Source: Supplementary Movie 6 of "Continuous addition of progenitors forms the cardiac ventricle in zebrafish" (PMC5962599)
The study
The authors make zebrafish reporter lines from a regulatory region of tbx1, a gene linked to heart and pharyngeal progenitors, and use light-sheet imaging, lineage tracing and FGF inhibition to study how the heart's ventricle and outflow tract form.

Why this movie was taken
The heartbeat makes live tracking of cells difficult, so one living tbx1:EGFP;myl7:DsRed2 embryo (n=1, no drug treatment stated) was filmed by high-speed light-sheet microscopy and the beating heart reconstructed. Every time point is shown at the same contraction phase (27), so beating is not visible. Cyan: tbx1:EGFP, tbx1 reporter activity, also present in tissue outside the heart. Red: myl7:DsRed2, differentiated heart muscle; DsRed2 folds slowly, so red lags behind the start of expression. Overlap looks whitish. Single panel, lateral view from the embryo's right side; the supplement gives anterior up, ventricle upper left, atrium lower right, but nothing is labelled in the frames. 28 to 52 h post fertilization, 72 frames, about 20 min apart. No scale given.

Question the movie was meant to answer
Where are the cyan and red cells in and around the heart, and do their positions, numbers or colours change over time?

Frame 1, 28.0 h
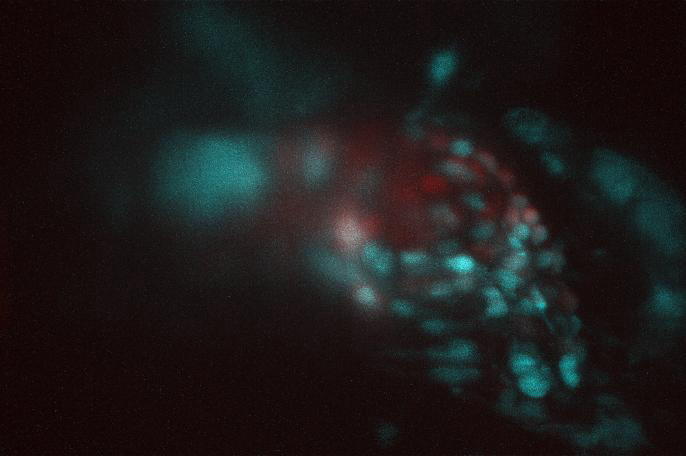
The zebrafish heart is being filmed while it is still a muscular tube, already beating at this age, with each time point shown at one contraction phase. In earlier work, first-wave cardiomyocytes build this tube and later-differentiating second-heart-field progenitors extend it at both poles, contributing mainly to the outflow tract and ventricle (PMC7914448). FGF signalling supports that addition. The tbx1:EGFP reporter marks cells with current or recent tbx1 enhancer activity, while myl7:DsRed2 marks cells committed to muscle, so the movie can test whether reporter cells lie within the myocardium and whether that arrangement changes.

At 28 h DsRed2 forms a weak, diffuse domain with a few brighter cells, as expected if slow folding leaves young muscle under-reported. Several cells along its borders carry both markers. Many neighbours show EGFP alone; they could be progenitors, new myocytes whose DsRed2 has not matured, or non-muscle cells such as pericardium. In the companion sequence of a single heartbeat at this age, contraction sweeps from the inflow end through the central dome and reaches the blurred EGFP mass beyond it last. That mass is therefore beating heart tissue at the arterial end, presumably the future ventricle or outflow tract, and the dome is presumably atrial. The EGFP-positive tissue behind the heart does not move with the beat, so it is extracardiac.

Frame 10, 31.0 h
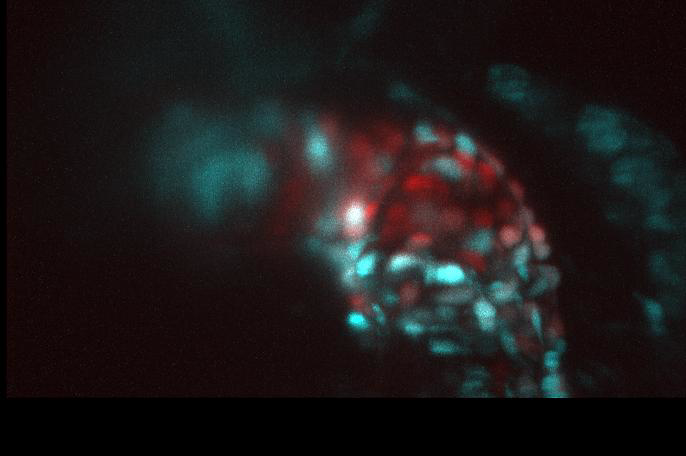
The heart muscle is accumulating mature DsRed2, and a mosaic myocardium is emerging. Between 28 and 31 h the weak haze resolves into individual cells, most clearly from about 30 h. Many cells in the dome's interior show DsRed2 with little EGFP, while EGFP-rich and double-positive cells lie among them and along the borders. Because EGFP is long-lived, the DsRed2-dominant cells probably had little reporter to begin with, as expected for first-wave cardiomyocytes, rather than having just lost it.

In the band below the dome, a pair of elongated, EGFP-bright cells keeps its place, and one of them turns paler as DsRed2 joins the EGFP. This fits some EGFP-only neighbours being young myocytes with immature DsRed2, though better focus could contribute. The heart's overall arrangement holds, so rising signal need not mean newly arrived cells. Cells lost at the lower edge are largely cropped by image alignment, so they do not show migration.

Outside the heart, a small EGFP-only cell moves tailward along the gap behind it from 29.7 to 31.0 h, by about four cell widths. It looks like a migratory cell of unknown type and stays outside the myocardium.

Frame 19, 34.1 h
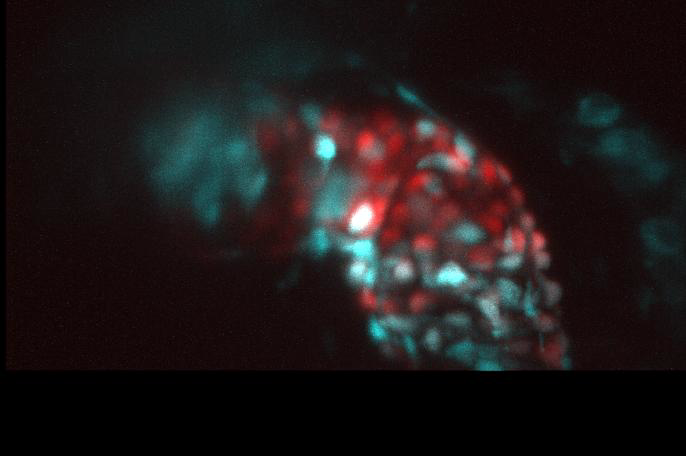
The heart muscle continues to mature with its mosaic largely intact. DsRed2 strengthens in individual cells across the dome and along the segment leading toward the broad EGFP mass, probably as the slow-folding protein accumulates in cells already committed to muscle. I see no clear stream of EGFP cells entering the heart, so these three hours don't demonstrate recruitment.

Below the dome, the trackable EGFP-bright pair again keeps its order. The cell nearer the inner bend, elongated at 31 h, is compact by 32.7 h and pale, almost pinkish by 34 h. This strengthens the case that it is a reporter-positive cell maturing as muscle. It stays round for over an hour without visible daughters, so reshaping or tilting fits better than division. Its partner pales only slightly, so the cells mature at different rates or started with different EGFP levels.

A diffuse EGFP patch sharpens beside the very bright double-positive cell at the bend from 32.7 h; a focus change could explain it as readily as new expression.

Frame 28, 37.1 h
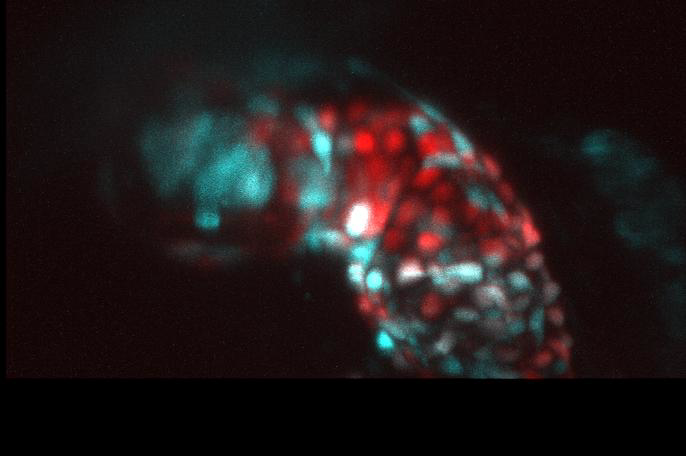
The heart muscle keeps maturing in place: DsRed2 strengthens in individual cells on both sides of the oblique crease in the presumed atrium, while EGFP-rich and double-positive cells still dominate toward its inflow end. At the arterial end, a thin DsRed2 outline emerges around the EGFP-rich mass by 36–37 h, so this mass lies within or against a muscular lobe, presumably the ventricle. Depth or slow DsRed2 folding could explain why the wall is faint.

The pair's inner cell becomes strongly double-positive by about 35 h and stays so. Its partner seems to stretch into a bar between 35.4 and 37.1 h, but a dimmer EGFP-positive neighbour lies between the two cells and accounts for much of the length. Overlap therefore explains the bar better than stretching, and no daughters are clear.

At the waist between the two lobes, a round EGFP-bright cell fades to thin, beaded EGFP at 34.8 h and returns in the same place as a brighter spindle by 36.5 h. It may be one cell leaving and re-entering the focal plane. At the inner bend, another EGFP-bright cell becomes distinct by 36.1 h. Neither gains obvious DsRed2, so both could be non-muscle cells or very young myocytes. Recruitment remains undemonstrated.

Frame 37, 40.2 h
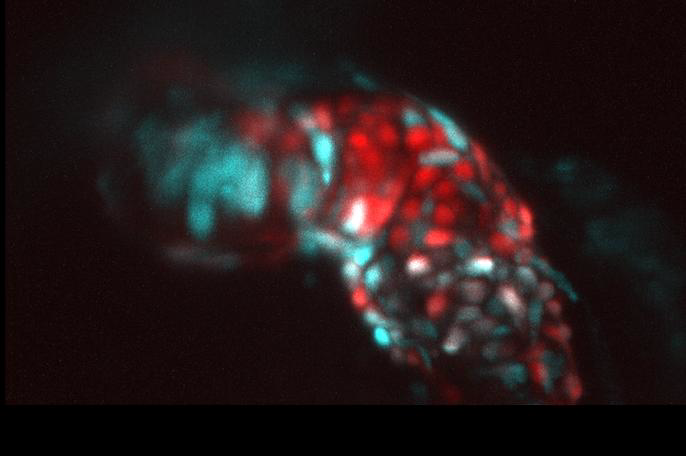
The presumed atrial muscle is settling into two reporter states. DsRed2 keeps rising in individual cells of the dome near the waist, while most cells below the trackable pair, toward the inflow end, remain pale or EGFP-rich. The inflow-end cells now visible farther down were uncovered by the shifting crop, so they are not recruits.

Cells change little in relation to their neighbours. The dim EGFP-positive link beside the pair fades by 38.5–39 h, leaving the partner as a compact oval that turns paler by 40.2 h as DsRed2 catches up with EGFP. The earlier bar was thus temporary, and no daughters are clear.

The spindle at the waist is stouter by 38 h and persists, which strengthens its identity as a real cell. It stays EGFP-dominant, but slow DsRed2 folding still permits a young myocyte. The DsRed2 outline of the ventricular lobe becomes more complete.

At 40.2 h the outer wall shows a slight notch near the boundary between the two reporter territories, where a fine EGFP-positive process projects off the heart. Both territories belong to the same chamber, so atrioventricular constriction is unlikely there; a pericardial or migratory cell at the surface could produce the appearance.

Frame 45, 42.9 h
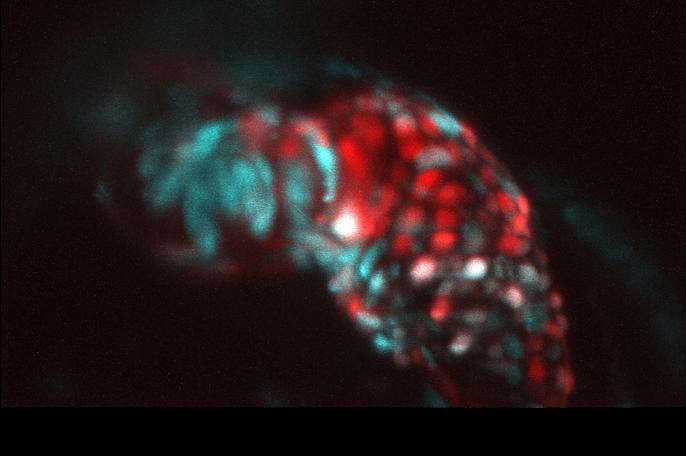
The heart muscle mostly holds its cell arrangement while individual cells keep changing shape. The trackable pair keeps its order, and both cells are now compact and strongly double-positive, so EGFP-rich cells can mature as muscle in place. Across the atrial mosaic, EGFP has begun to fall while DsRed2 holds, perhaps because the reporter is being switched off.

The spindle at the waist lengthens into a thin, curved process by 42.9 h. It still gains no clear DsRed2 about six hours after becoming distinct, which makes a non-muscle identity more plausible, though slow folding leaves room for a late myocyte. The very bright double-positive cell at the bend rounds up, perhaps through tilting or contraction of the wall, with no daughters visible.

Pale cells appear along the dome's outer rim from 42.5 h. Their sudden arrival fits a new plane of the wall coming into view better than recruitment. The extracardiac EGFP tissue behind the heart has faded almost to background, through reporter loss or by leaving the focal plane.

The outer-wall notch has not deepened. The narrowing between the atrial and ventricular lobes, where the spindle lies, is the more likely site of the atrioventricular canal.

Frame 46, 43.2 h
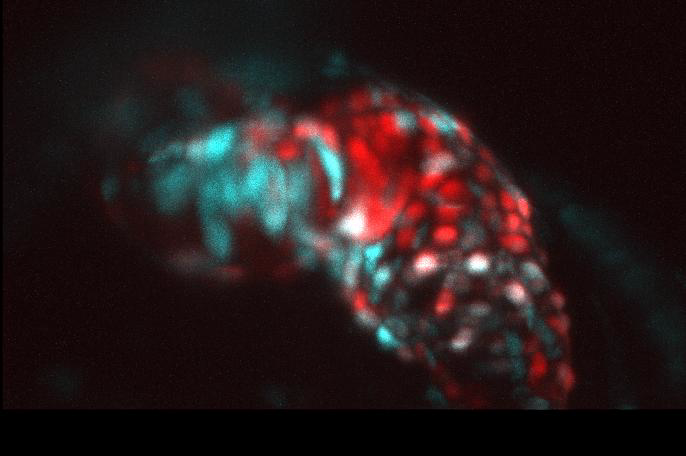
The heart muscle keeps its mosaic over these 20 minutes, with small shape changes near the inner bend. The very bright double-positive cell, round at 42.9 h, is now wedge-shaped and tapers toward the ventricular lobe. Its rounding was therefore brief, which argues against preparation for division and favours tilting or wall deformation. Just below it, an EGFP-bright cell changes from a slim streak to a compact wedge without clear DsRed2. The trackable pair stays strongly double-positive and in order.

The spindle still lacks clear DsRed2 and now looks smoother and less drawn out at its tip, so its lengthening was not steady growth. The EGFP-rich tissue in the ventricular lobe sits about 5% closer to the pair, which barely moves. The lobe could be bending toward the atrium, but a small rotation, imperfect phase matching or a changed delay between the two chambers' contractions would look the same. No EGFP cell visibly enters the myocardium.

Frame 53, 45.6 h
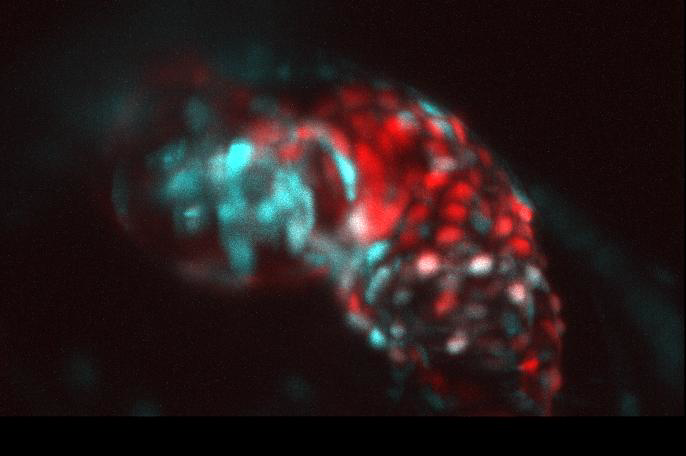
The ventricular lobe is being drawn toward the atrial dome while the rest of the myocardium holds its mosaic. The EGFP-rich tissue inside it closes on the trackable pair by nearly a tenth between 43.2 and 44.6 h, then roughly holds its distance to 45.6 h. A drift over several frames makes imperfect phase matching less likely. It fits looping or bending of the tube, although slow rotation of the embryo, or a gradual change in when the ventricle contracts relative to the atrium, remains possible. The tissue moves as a coherent mass, without visible single-cell entry into the myocardium.

The EGFP-bright cell below the bend alternates between compact and streaked shapes, so the wedge noted at 43.2 h was not lasting remodelling; tilting or phase differences are likelier. The spindle keeps its place along the waist and still shows no clear DsRed2, which leaves a non-muscle identity open. The very bright double-positive cell fades abruptly at 45.6 h, as gaps sharpen in the nearby EGFP-rich tissue. Leaving the focal plane explains this better than sudden loss of two stable proteins.

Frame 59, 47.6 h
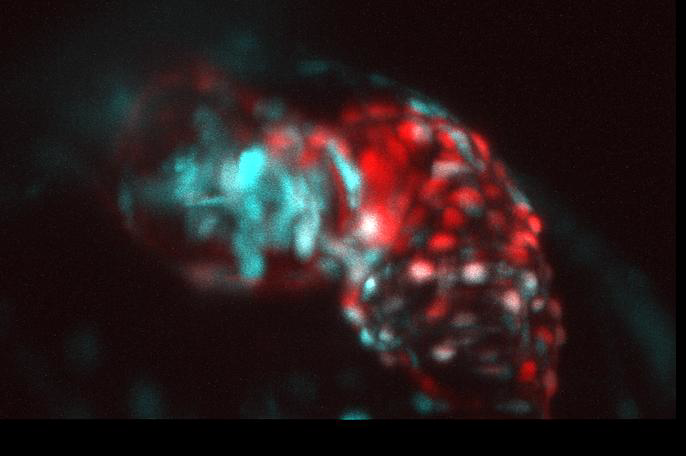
The heart keeps its regional organisation as the two muscular lobes fold closer across a narrow waist. The EGFP-rich mass in the ventricular lobe resumes its approach and is nearly a tenth closer to the trackable pair at 47.6 h than at 45.6 h. The faint, rounded DsRed2 outline around the mass grows brighter, and a thin DsRed2 layer sharpens in the cleft beside the atrial dome at 47.3–47.6 h. This fits a ventricular wall and a developing atrioventricular canal. The mass itself could be EGFP-rich ventricular muscle, its lining, or outflow-tract tissue overlapping the ventricle in this view. Weak DsRed2 in this lobe could reflect later differentiation or imaging depth.

The very bright double-positive cell at the bend recovers by 45.9 h, supporting a focal-plane cause for its fading. The spindle lining the cleft remains EGFP-dominant, so endocardium or another non-muscle identity remains plausible. Flat EGFP-rich cells persist along the dome's outer rim, probably as pericardial covering. The trackable pair keeps its place, and no EGFP cell visibly enters the muscle.

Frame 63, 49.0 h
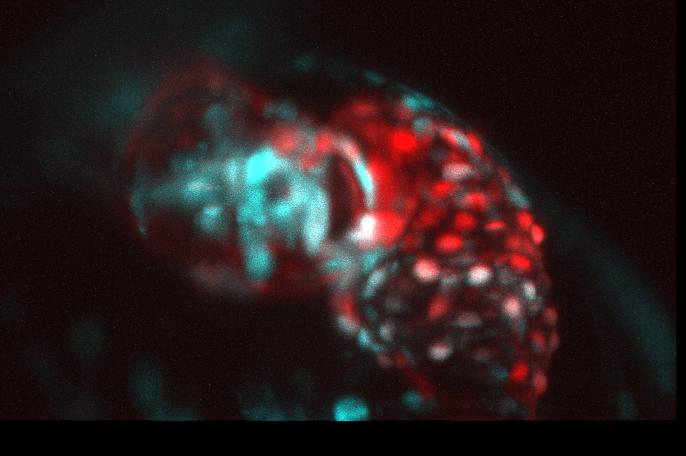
The heart's two lobes keep their arrangement while the wall in the cleft between them becomes easier to resolve. From 47.9 h the spindle forms part of a smooth arc, its upper end running into a pale, double-positive stretch that meets DsRed2 cells at the waist. A thin DsRed2 layer lies along its cleft-facing side. This weakens the non-muscle reading: the spindle could be a flattened reporter-positive myocyte whose DsRed2 is still maturing, although a separate muscle cell overlapping its tip would look the same. Its middle remains EGFP-dominant.

The dark space facing the arc becomes darker and better defined by 49.0 h but is no wider than at 45.6 h. It has probably come into sharper focus rather than opened.

The very bright double-positive cell at the bend blurs and then sharpens again, so it shows no lasting change. The trackable pair stays double-positive and in order, and no EGFP cell visibly joins the muscle. Large, rounded EGFP-positive cells are now distinct beyond the atrium's yolk-facing side, partly because the crop uncovers them.

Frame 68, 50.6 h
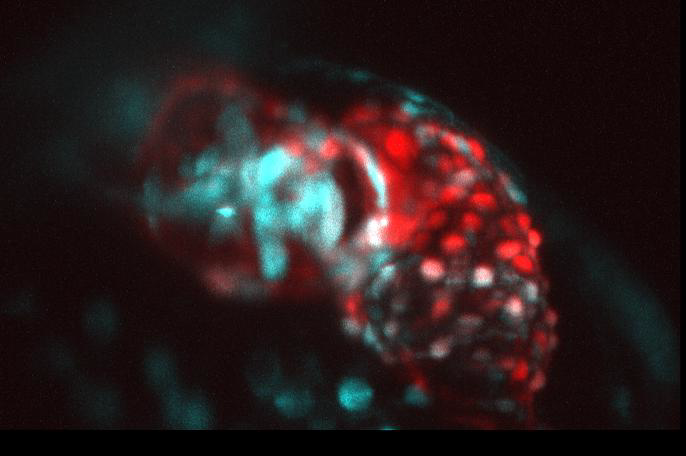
The heart keeps its two-lobed layout while the ventricular lobe goes on edging toward the atrium. Its EGFP-rich tissue moves closer to the trackable pair at 49.3 h, relaxes by 50.0 h and closes again by 50.6 h, when it is about 14% nearer than at 45.6 h. Single steps partly reflect imperfect phase matching, but the trend fits continued folding, slow rotation or changed contraction timing.

The EGFP-bright spindle keeps its arc shape and stays EGFP-dominant, with pale and DsRed2-bearing cells at its upper end. It looks paler from 49.3 h, but DsRed2 haze around it rises too, so its identity stays open. Pale tissue bounds the dark space at both ends, so this could be lumen or cardiac jelly near the atrioventricular canal, though a groove seen in section remains possible.

The very bright double-positive cell is round at 50.0 h, wedge-shaped at 50.3 h and lobed at 50.6 h. This could be an overlapping neighbour or early division. A tiny EGFP-bright spot inside the ventricular lobe sharpens at 50.0–50.6 h, as it did around 46 h, so it probably passes through the focal plane. The pair's inner cell is losing EGFP while its DsRed2 stays high.

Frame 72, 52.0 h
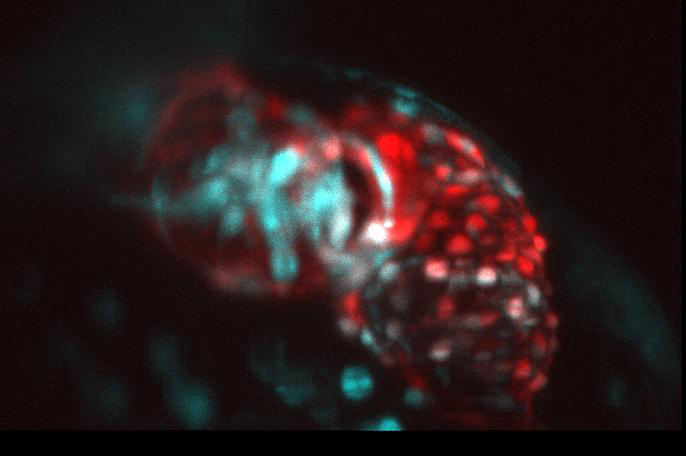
The heart ends the movie two-lobed and mosaic, with its ventricular lobe closer to the atrium. The step in the last frame is no larger than earlier frame-to-frame differences, but it extends the approach: the EGFP-rich tissue now lies about a quarter nearer to the trackable pair than at 43.2 h. Folding, slow rotation and changed contraction timing remain possible causes.

The very bright double-positive cell is compact at 51.0–51.3 h, and a small companion spot returns beside it at 51.7 h. A neighbour or wall fragment moving in and out of focus now fits better than division. The strongly DsRed2-positive cell high in the dome turns two-lobed only at 52.0 h, so division and overlap remain open.

The spindle stays EGFP-dominant beside a thin DsRed2 layer, its identity unresolved. Across the movie, DsRed2 rises within a stable atrial arrangement, and EGFP in the inflow-side mosaic falls to about half its 34 h level while DsRed2 there does not. This supports local muscle maturation, probably with fading tbx1-reporter activity, though photobleaching could contribute. It neither shows nor excludes progenitor recruitment outside the visible plane.

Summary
The heart forms as cardiomyocytes switch on muscle genes and the tube bends into chambers. In other work, first-wave muscle builds the tube and second-field progenitors extend it at both poles (PMC7914448), supported by FGF. At 28 h, DsRed2 is weak and diffuse, with some double-positive cells at its borders. A companion sequence of one heartbeat at 28 h shows contraction passing from the central dome to the blurred EGFP mass, so the dome is probably atrial and the mass ventricular or outflow tissue. By 37.1 h, individual atrial muscle cells are clearly labelled, and a thin DsRed2 wall emerges around the EGFP-rich mass.

From 37 to 43 h, the atrium separates into a DsRed2-dominant territory near the waist and a pale, double-positive mosaic toward the inflow end. The trackable pair stays at this border to 52 h; both cells become strongly double-positive without changing places, and their EGFP later declines.

The EGFP-rich tissue of the ventricular lobe moves about a quarter closer to the pair between 43.2 and 52.0 h, with short pauses. This fits looping, but slow rotation or changed contraction timing could contribute. Changes in focus, cropping and depth limit comparisons of intensity and cell number.

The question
The movie answers this partly. EGFP-positive cells lie within the beating heart and in surrounding tissue, and double-positive cells are visible from 28 h. DsRed2-dominant cells fill much of the atrium near the waist, double-positive cells cluster toward its inflow end, and EGFP predominates inside the ventricular outline (43.2–52.0 h). DsRed2 rises clearly between 28.0 and 37.1 h. EGFP in the inflow-side mosaic falls to about half between 34 and 52 h, while DsRed2 there does not fall. Positions inside the atrium change little; the ventricular lobe approaches as a whole. One EGFP-only cell moves along the gap behind the heart (29.7–31.0 h) without entering it. Numbers cannot be counted reliably. No EGFP cell is seen entering the muscle, but recruitment outside the visible plane is not excluded.

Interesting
1. The atrium keeps a border between DsRed2-dominant and double-positive muscle (43.2–52.0 h). It could mark different progenitor origins or differentiation times. I am confident of the pattern, not its cause. Photoconverting myl7:Kaede early, or tbx1-driven Cre tracing, would test this.

2. An EGFP-bright spindle becomes a smooth arc beside the dark space at the waist, with a thin DsRed2 layer alongside (43.2–52.0 h). It could be a late-maturing myocyte or endocardium near the forming valve. The arc is clear; its identity is not. Adding a kdrl endothelial reporter and a membrane marker would distinguish these.

3. Large, rounded EGFP-positive cells become distinct outside the heart on its yolk-facing side from about 47.6 h, partly uncovered by the crop. They are larger than most cardiac cells, so hatching-gland or yolk-surface cells are possible, as are pericardial or proepicardial cells. Confidence is low. Imaging deeper stacks with hatching-gland, tcf21 or tbx18 markers, then following the cells past 60 h, would identify them and show whether they reach the heart.

